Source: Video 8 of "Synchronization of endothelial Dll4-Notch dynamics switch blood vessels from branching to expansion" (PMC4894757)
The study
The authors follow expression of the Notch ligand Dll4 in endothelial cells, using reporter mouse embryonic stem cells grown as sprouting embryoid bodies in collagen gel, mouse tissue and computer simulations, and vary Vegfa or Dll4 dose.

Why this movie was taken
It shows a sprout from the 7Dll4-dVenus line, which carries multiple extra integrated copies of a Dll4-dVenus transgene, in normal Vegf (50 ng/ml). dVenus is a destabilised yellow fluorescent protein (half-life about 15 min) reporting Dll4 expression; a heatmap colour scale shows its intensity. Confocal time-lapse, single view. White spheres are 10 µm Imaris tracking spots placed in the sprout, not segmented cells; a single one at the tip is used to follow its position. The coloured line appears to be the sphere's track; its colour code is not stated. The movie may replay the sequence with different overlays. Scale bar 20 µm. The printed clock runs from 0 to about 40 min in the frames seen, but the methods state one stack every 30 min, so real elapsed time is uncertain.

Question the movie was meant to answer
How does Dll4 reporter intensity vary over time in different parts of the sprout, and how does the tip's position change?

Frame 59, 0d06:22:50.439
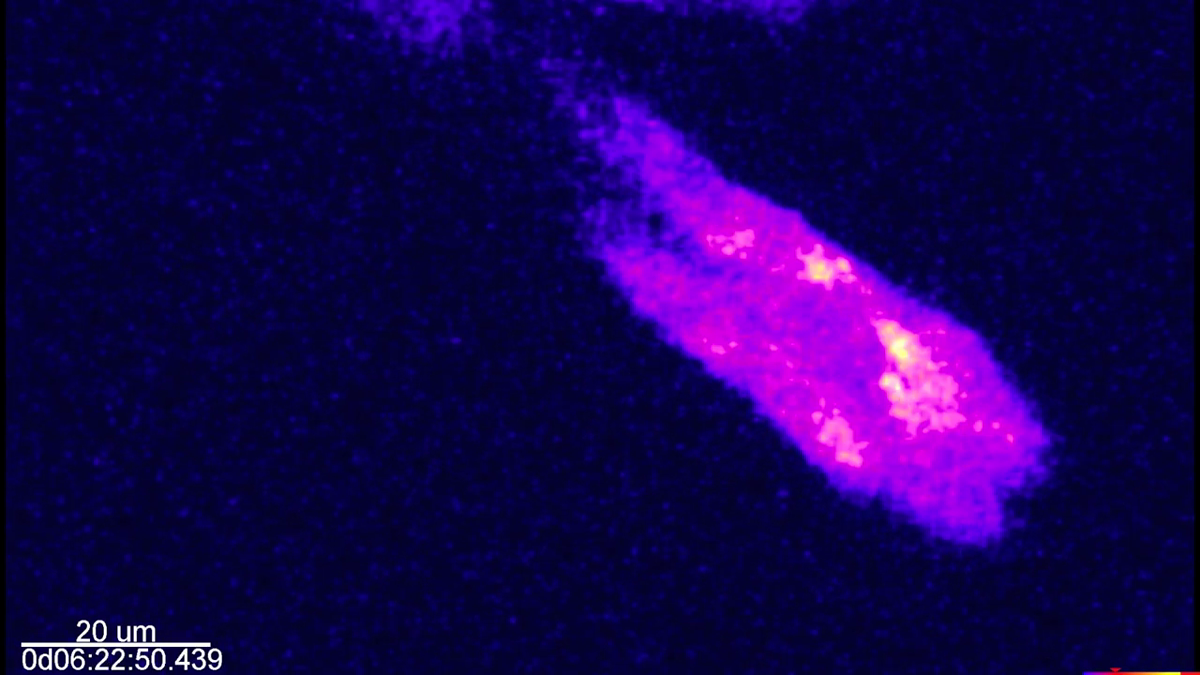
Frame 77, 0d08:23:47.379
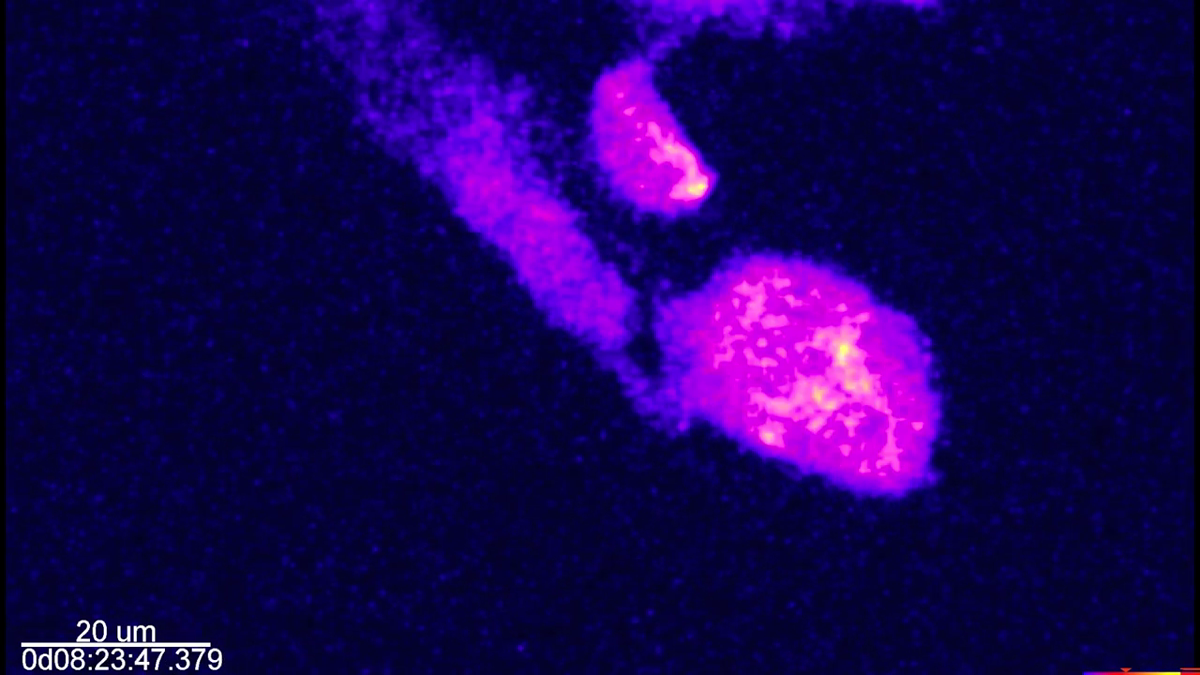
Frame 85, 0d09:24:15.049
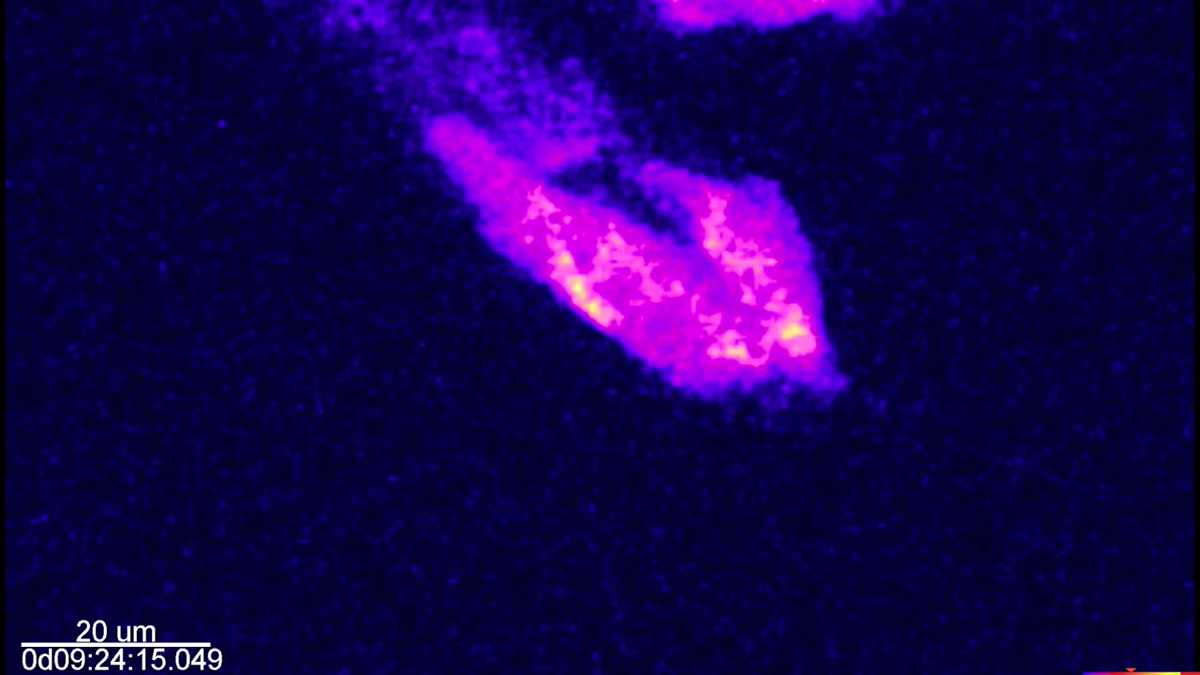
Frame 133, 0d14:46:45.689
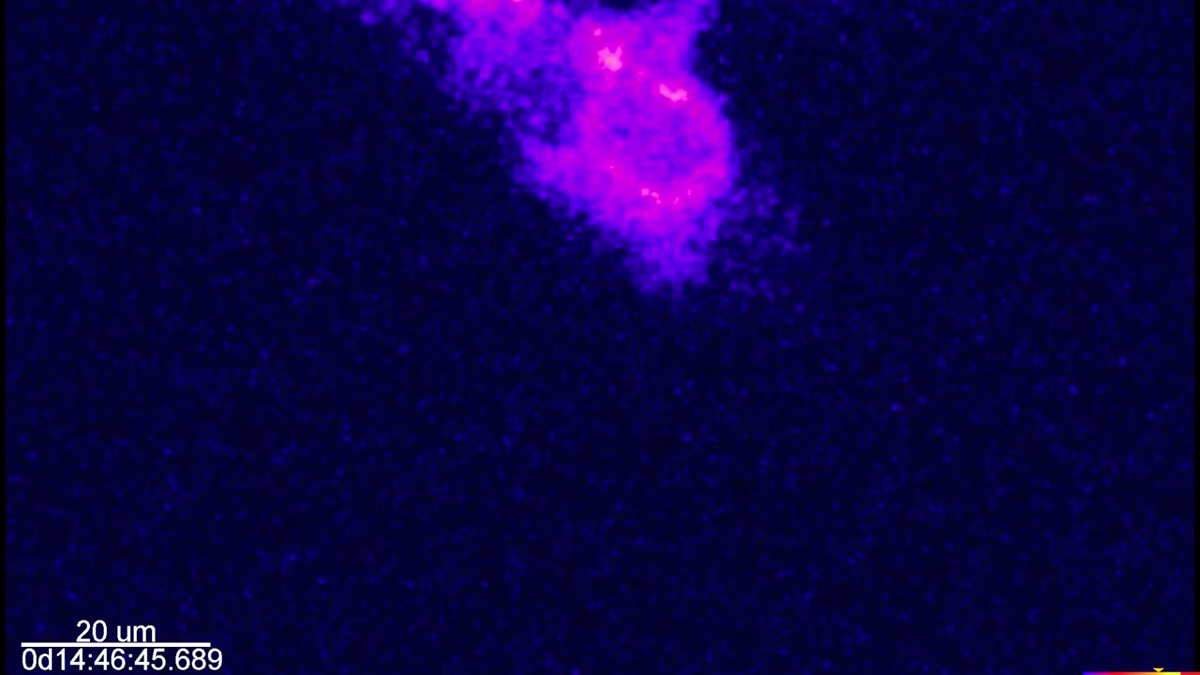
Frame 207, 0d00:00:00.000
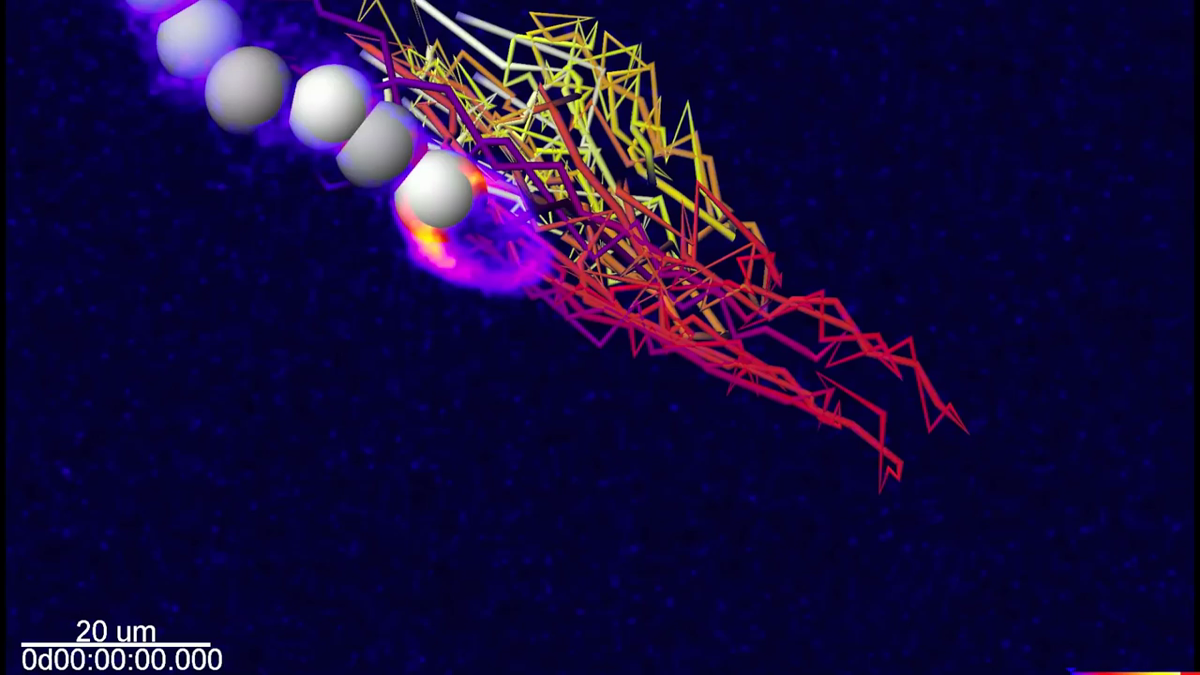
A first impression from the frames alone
Separate re-extensions stop at nearly the same place, short of the first reach. Seen: after the large retraction the visible tip comes back to a similar position at about 11:45, 13:46, 15:47, 17:48 and 21:50, within roughly 10 µm by eye, although it withdraws in between and different strands lead. It never regains the 7:23 position. Inference: the edge may meet a matrix feature left by the first advance, such as a remodelled collagen channel, a dense zone or a retained adhesion, or the stalk may have a length limit set by tension. This would be a memory of the earlier excursion held outside Dll4-Notch.

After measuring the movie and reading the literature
Sprout re-extensions fall short, without a fixed stop
After one large advance and retreat, this blood-vessel sprout pushes out again three times, reaching less far each time, and its stopping points give no good evidence of a fixed barrier or a stored memory, though three turns are too few to rule one out.

The question was whether this sprout, after its large retraction, keeps stopping at one place as if the matrix remembered the first advance. The tests that would settle it, imaging collagen and following depth, cannot be done from this movie, and my own clustering test is weak: with three turns it found a planted wall in only 16% of simulations.

Over 69 real time points about 20 min apart, the leading edge first reaches 58 µm at 7.4 h. It then withdraws and comes out three more times, to 34, 29 and 21 µm at 12.1, 16.8 and 21.5 h, with minima of 25, 12 and 5 µm. So 3 of 3 later extensions fall short of the first, as the reader said. They do not share a stop along the axis: each ends behind the last. Of the five times named, three catch the tip in mid-movement, and all five span 14 µm.

Some measurements favour the reader. The 12 h and 16 h peaks are 8 µm apart in the image plane, and paths overlap. A sideways offset of 14 µm that I first saw came from a single frame, so I dropped it. The third peak is about 13 µm from both others. Turning points are no tighter than shuffled steps or a confined walk gives (p about 0.3-0.5). The first advance went from 22 to 37 µm in one interval, so nothing evidently blocked that range then.

No shared rule appears elsewhere. The two other sprouts of the same line both pass their first reach (Videos 12 and 13), as does Video 15. Video 9 alone stays short, and its authors report drift. I ran no clustering test on these.

The paper describes advance, retraction and renewed advance, and Fig 4l plots it for this sprout with two lower, similar later peaks. That curve follows a sphere 14-31 µm behind the visible edge, and my 2D track of it does not reproduce the equal heights. Collagen IV sleeves ahead of retracted vessels are reported in retina. Footprint memory in isolated cells produces turns at the border of explored ground, not well short of it. Cell U-turns and overtaking in collagen sprouts are known.

Best reading: iterative extension and retraction, already in the paper, with falling reach in one sprout. Exchange of leading cells is inferred. Dll4 as driver is not supported by my rough brightness measure, which changed sign. Drift, depth and reporter fading, the last worth several µm near 15 h, remain possible contributors.

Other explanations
1) Matrix feature or memory: about 7%. For: 12 h and 16 h stops 8 µm apart and overlapping paths; before the first big step the tip spent 0.3-2.4 h at 12-23 µm, overlapping the third stop at 21 µm; collagen IV sleeves exist ahead of retracted vessels in retina. Against: third stop 13 µm from both others; the first advance went from 22 to 37 µm in one step, so nothing evidently blocked the 24-34 µm range then; a cleared channel should ease re-entry (inference). Deciding test, collagen imaging, cannot be run here.
2) Length limit from stalk tension or cell supply: about 10%. For: falling maxima. Against: a fixed limit predicts equal maxima; base is outside the frame.
3) Stage or gel drift producing the decline: about 5%. No fixed marker. Weak evidence against: at about 17-21 h the structure at top right moves down into frame by a few µm, but it is living tissue.
4) Reporter fading read as retraction: partial, several µm near 15 h.
5) Movement in depth: about 3%, not testable in one projected view.

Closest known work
Nearest: PMC4894757 (source, passages and figures opened): the same sprout, its cycle and its displacement plot; left over are only the falling edge maxima (34, 29, 21 µm) in one sprout. PMC6594931 (opened, passages): mouse aortic sprouts in collagen, single cells go forward, make U-turns and overtake at the tip; no common stop claimed. PMC8257581 (opened, passages): isolated cells on patterns leave footprints and reverse at the edge of explored ground; here the turns are 24-37 µm short of the furthest point, in a multicellular sprout in gel. PMC6863948 and PMC8484481 (search openings only, not opened): reuse of abandoned vessels; collagen fibres guiding regrowth.

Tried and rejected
Three thresholds (agree within a few µm at the peaks). Single and block shuffles and AR(1): no excess clustering. Planted-wall control: 16% power, so the nulls are weak. 'Different lateral path' argument: withdrawn after 3-frame averaging. 'Whole zone crossed in one step': withdrawn; the tip was at 22-23 µm for two frames before the jump. Tip brightness against position: sign not consistent. Video 13 axis fit replaced by distance from the stalk base. Video 15 late jump rejected as another object. Sphere track rejected as edge measure.

